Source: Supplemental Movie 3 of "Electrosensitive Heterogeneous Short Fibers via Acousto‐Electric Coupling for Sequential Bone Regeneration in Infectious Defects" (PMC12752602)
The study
The authors make short-fiber scaffolds carrying piezoelectric iron-doped barium titanate nanoparticles and conductive graphene oxide, drive them with ultrasound (1 MHz, 50% duty cycle), and test effects on bacteria and on bone marrow-derived mesenchymal stem cells (BMSCs) isolated from 4-week-old male rats.

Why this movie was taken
It is one of four live-cell recordings of calcium in BMSCs "under different parameters". The paper compares no ultrasound with 0.5, 1 and 1.5 W/cm²; which condition this file shows is not stated, nor whether ultrasound is on during filming. Green is a fluorescent calcium indicator, probably Fluo-4 AM (the green calcium dye in the methods), brighter when free intracellular calcium rises. Single panel, one field, 61 frames, no labels, clock or scale bar; the frame interval and scale are not given.

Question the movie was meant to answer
Does the calcium signal in individual cells change over time under this condition, and if so in which cells, how strongly and how often?

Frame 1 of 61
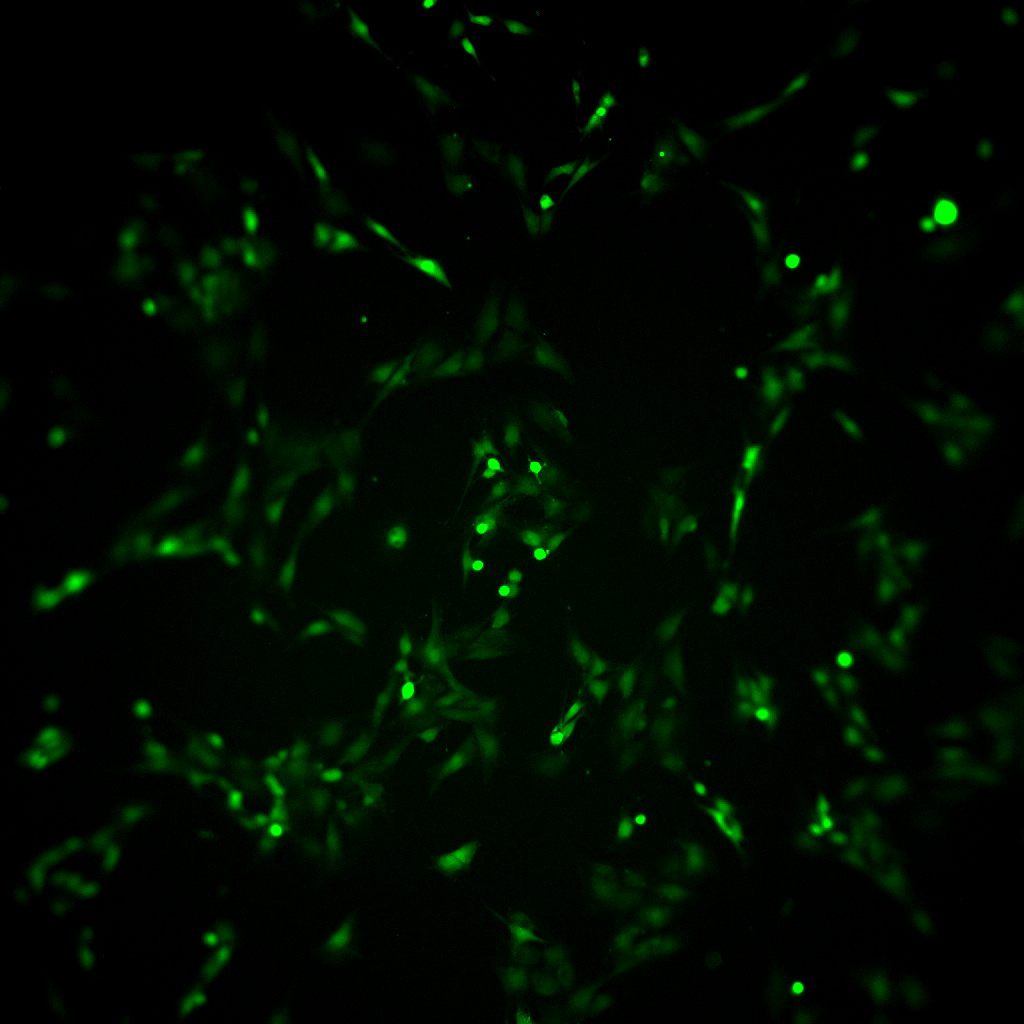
These are rat bone marrow stromal cells, adherent progenitors that can form bone, loaded with a calcium indicator, probably Fluo-4, which esterases trap inside living cells. At rest, such cells keep cytosolic calcium near 100 nM by pumping it into the endoplasmic reticulum and out across the plasma membrane. In other work on these cells, IP3-driven store release, store refilling and entry through mechanosensitive or voltage-gated channels produce transients or slow oscillations, which can feed into osteogenic signalling. The experiment asks whether ultrasound, acting by pressure or through charge from the piezoelectric fibres, engages that machinery; this file's dose is unknown.

For now, most cells hold a low to moderate signal. They are attached and spread, spindle-shaped or stellate, gathered in strands and clusters with bare substrate between them, and some touch neighbours through thin processes, a possible route for sharing signals. A minority are compact, round and very bright, several sitting among the central cluster. They may be poorly attached, dividing or calcium-overloaded, but a rounded cell also packs more dye into the light path, and this dye is not ratiometric. Blurred cells lie out of focus, which also affects their brightness. One frame therefore gives each cell's baseline, not evidence of signalling; only change within a cell will show that.

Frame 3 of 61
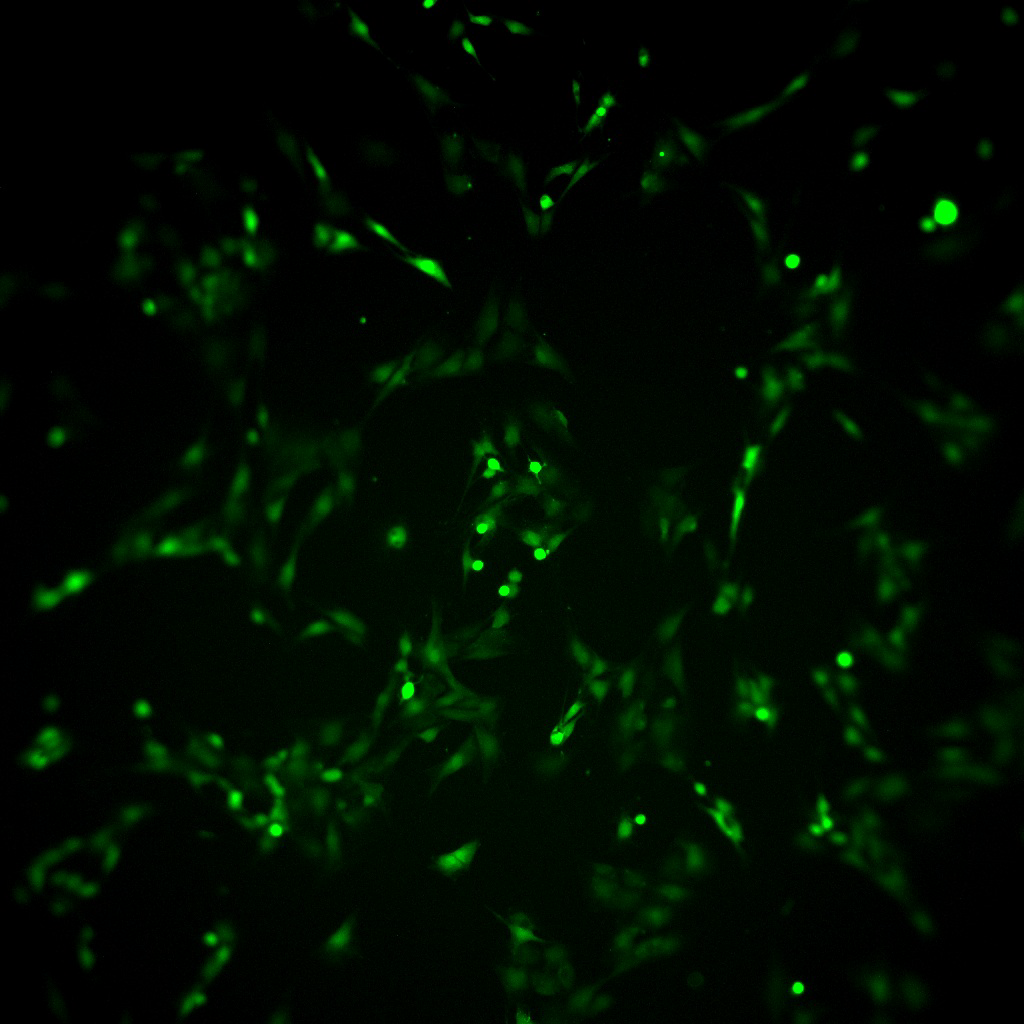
Most stromal cells hold their calcium steady over these first frames, but a few are already changing on their own. A spindle cell in the strand above and to the left of the central cluster brightens by about a third from frame 1 to 3, and a polygonal cell near it by about a fifth; both gain far more than the bare substrate around them. A spread cell at the head of the arc on the right dims meanwhile, as if caught in the fall of an earlier rise. In a non-ratiometric dye, a change inside an unmoving outline fits a calcium rise or recovery, probably store release or channel entry followed by pumping.

The round, very bright cells in the central cluster stay bright. That fits thick dye-filled bodies or sustained high calcium, and their signal is near saturation, so a further rise could be hidden.

The changing cells are scattered. Whether they are firing spontaneously or answering a stimulus cannot be told from three frames.

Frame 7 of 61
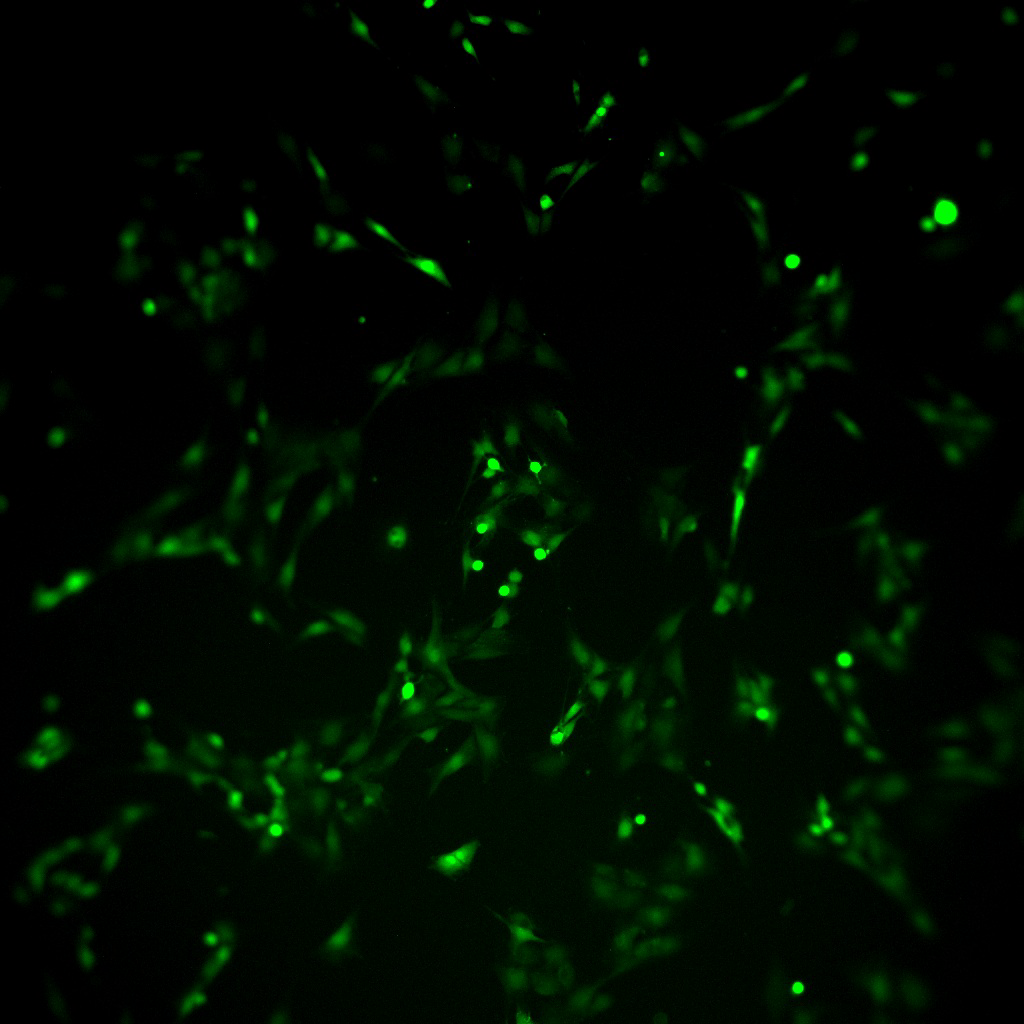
Several stromal cells now produce clear calcium transients, each on its own schedule. The spindle cell above and to the left of the central cluster peaks at frame 5 and is falling by frame 7, while the polygonal cell near it has been falling since frame 3. A spread cell at the head of the arc on the right flashes to well over half again its signal at frame 5 and is back down one frame later. Rapid store release or channel opening, then uptake into the endoplasmic reticulum and extrusion, would give that shape.

The isolated spread body below the central clusters also rises clearly, well beyond the slight brightening of the substrate around it. A dark seam divides it, probably between two abutting cells: one side has levelled off by frame 5 while the other still climbs at frame 7. That lag could be a signal relayed across the contact, or two independent rises.

The faint spread cells above the central cluster dim together with bare background there, so that loss is not calcium clearance. Most cells remain quiet, and no wave crosses the field.

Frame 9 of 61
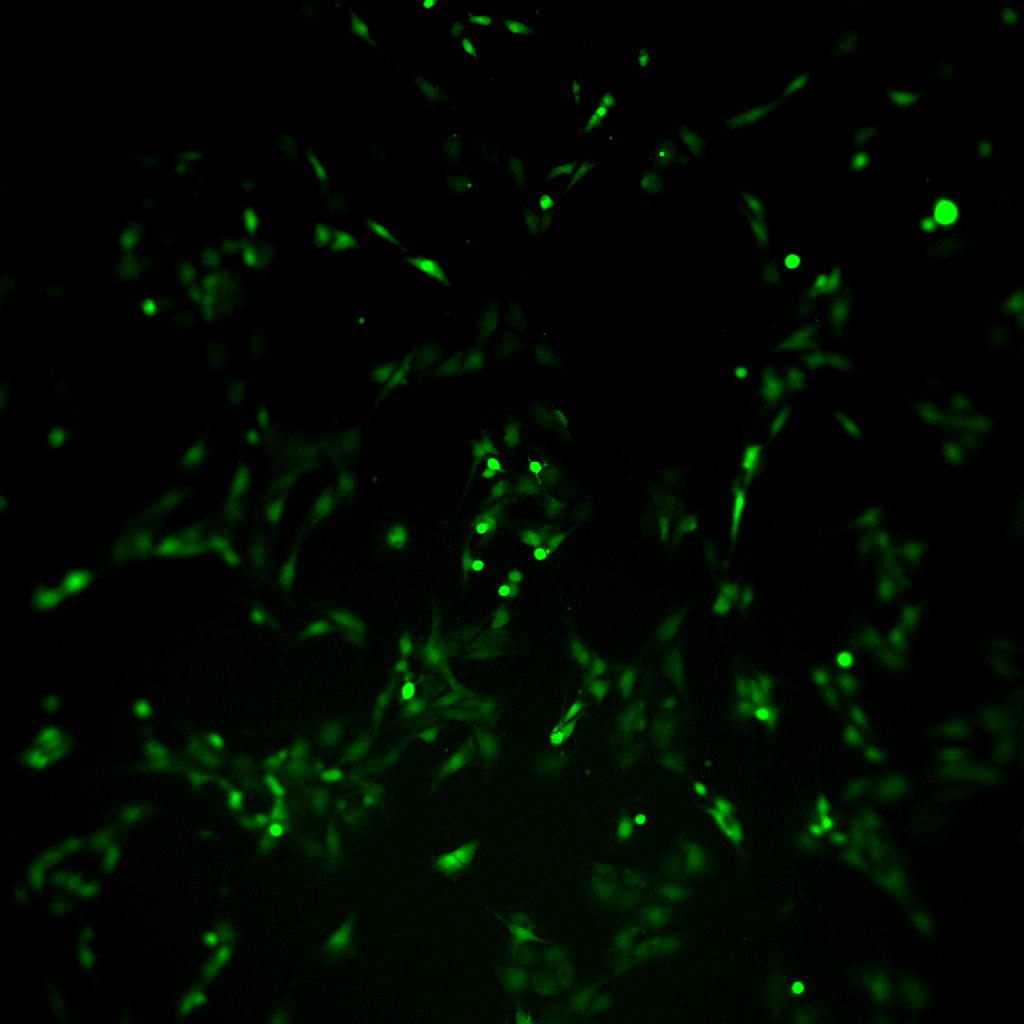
Some stromal cells recover while others begin to fire. Both halves of the isolated pair below the central clusters dim from their frame 7 high, by more than the shared background loss, so their rise was a real transient now being cleared by calcium reuptake and extrusion. The spindle cell above and to the left of the central cluster is also well down from its peak.

New rises start elsewhere. A small oval cell at the edge of the cluster low on the left jumps at frame 8 and has begun to fall at frame 9, a dim cell in the strand just above the central cluster peaks at frame 8, and a spindle cell at the top of the field climbs by about a third. These cells are far apart, which suggests local, cell-autonomous triggers instead of one shared signal.

A round cell far out on the left, not saturated, has also brightened steadily, so round cells are not all static; those of the central cluster stay near saturation. Faint cells and bare substrate keep dimming together, most likely an illumination or encoding drift.

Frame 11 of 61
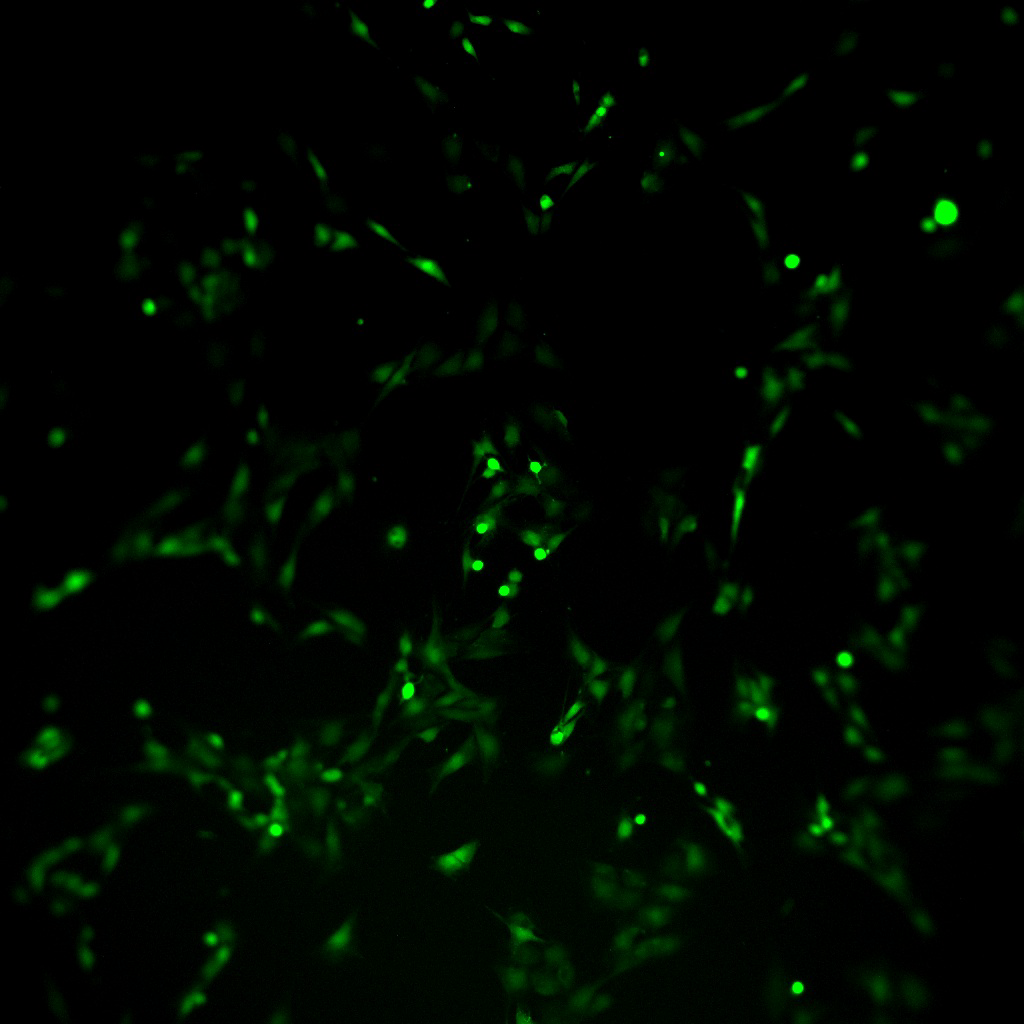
The spindle cell at the top of the field reaches the peak of its calcium transient at frame 10, about half again its starting signal, and is already falling at frame 11. Its outline does not change, so dye packing cannot explain the rise; store release or calcium entry, quickly opposed by pumping, probably can.

The isolated pair below the central clusters goes on dimming in both halves, the recovery phase of the transient that peaked at frame 7. The brightest spindle cell above and to the left of the central cluster, near saturation at the start, now drops well below it, next to the partner that peaked at frame 5. The two touch end to end and were high together, so they may share a signal, but saturation hides which rose first. The dim cell in the strand above the central cluster is back at baseline.

The slight dimming of the faintest cells is again shared with bare background. The compact bright cells of the central cluster keep their shape and signal, with no sudden dye loss that would suggest membrane rupture.

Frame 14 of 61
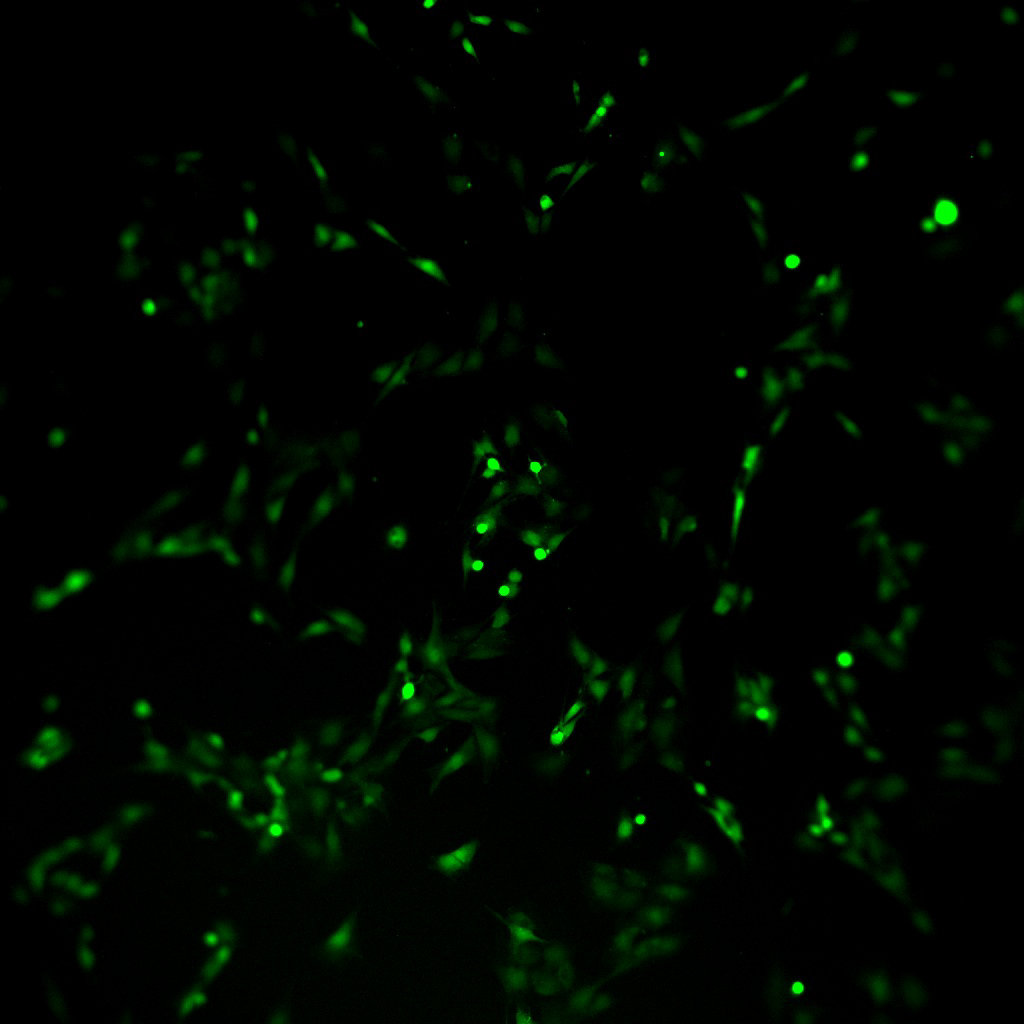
The early transients have now largely run their course. The spindle cell at the top of the field returns to its starting level by frames 13–14, the bright spindle cell above and to the left of the central cluster settles after losing roughly a quarter of its signal, and the isolated pair below the central clusters nears the end of its decline. Full recovery over a few frames is what calcium pumping into the endoplasmic reticulum and out of the cell should produce, and dye leakage or bleaching would not single out these cells.

A round cell high on the right, not saturated, starts to brighten, up about a quarter from its initial level by frame 14. The round cell far out on the left also holds its raised signal, so some compact cells are signalling more slowly than the spindle cells.

The faintest cells dim with the haze over bare substrate, which still points to illumination or encoding drift. Spread cells keep their outlines, with no visible retraction. Most cells stay quiet, and nothing synchronises the active minority.

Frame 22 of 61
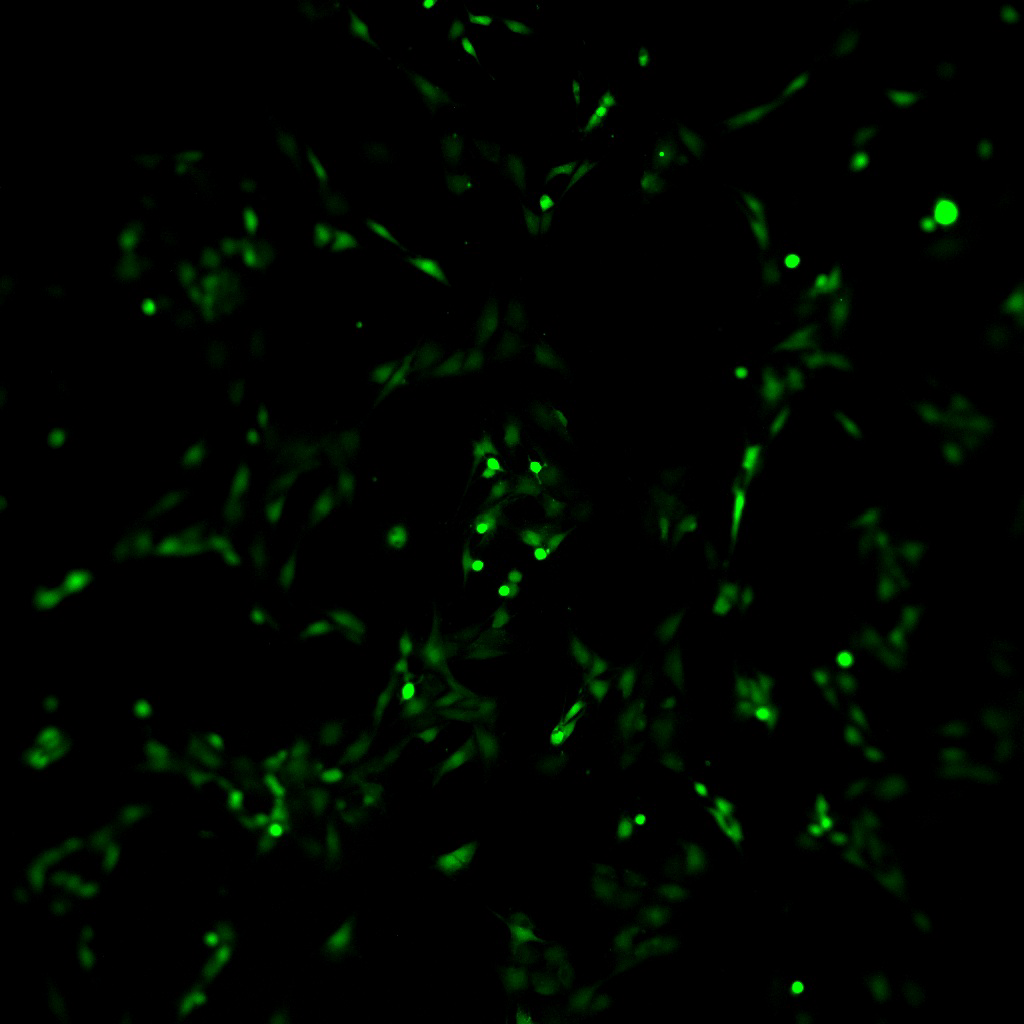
Calcium transients continue in single stromal cells across this longer stretch, and one repeats. A cell in the strand left of the central cluster, which had faded from a high level at the start, rises again by about a third at frame 18 and is down by frame 21. The round cell high on the right jumps at frame 15, peaks at frame 16 at about 1.6 times its starting signal, then falls by about a fifth. A spindle cell in the arc on the right flares at frame 22. Refilled stores releasing again would explain a repeat, though entry through channels is equally possible.

The round cell far out on the left peaks near frame 18, a much slower rise than those of its spindle neighbours.

A dim spread cell toward the top also gains signal to about frame 21. Bare substrate there does not brighten, so a small calcium rise is the likelier reading. The lower clusters and their haze fade together through drift. Spread cells stay attached, and no wave links the active cells.

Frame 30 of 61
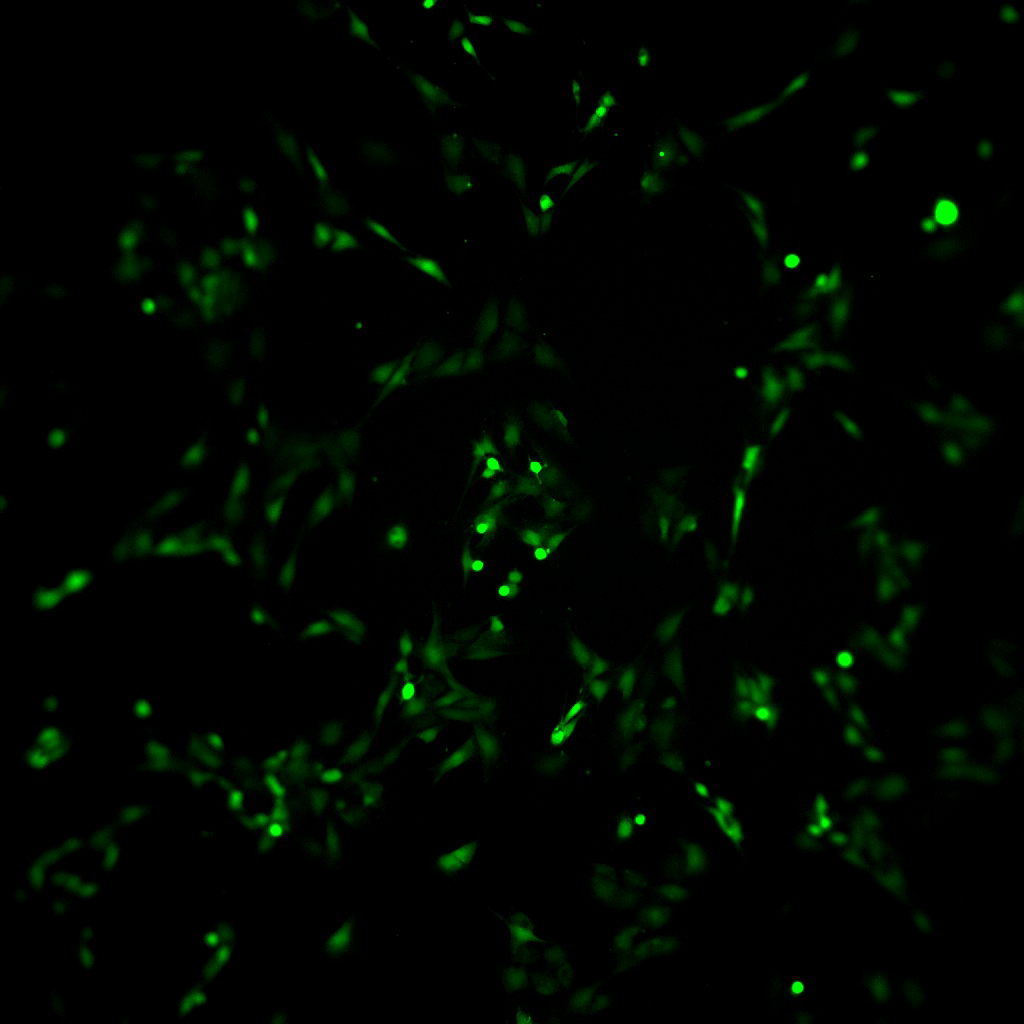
One stromal cell just below the central cluster, beneath its lowest pair of rounded cells, now retracts. Its tilted oval body keeps its form through frame 24, then from frame 25 slides by about half its length away from the cluster as its upper end lets go, drawing into a compact wedge whose brightest part nearly doubles by frame 30. Calcium-calmodulin could drive this through myosin light-chain kinase, but the brightening is not proof: the body packs its dye into a smaller area and slides over the edge of a broad, faint neighbour, whose light adds to its own.

Elsewhere calcium transients go on without shape change. A dim spread cell above the central cluster fires a second time at frame 24, the round cell high on the right fires again at frames 23–24, and a dim cell in that upper strand and the small oval cell low on the left repeat near frames 26–28. Repeats in the same cells suggest slow, irregular oscillation, probably cycles of store release and refilling. None spreads to neighbours, and none accompanies the retraction.

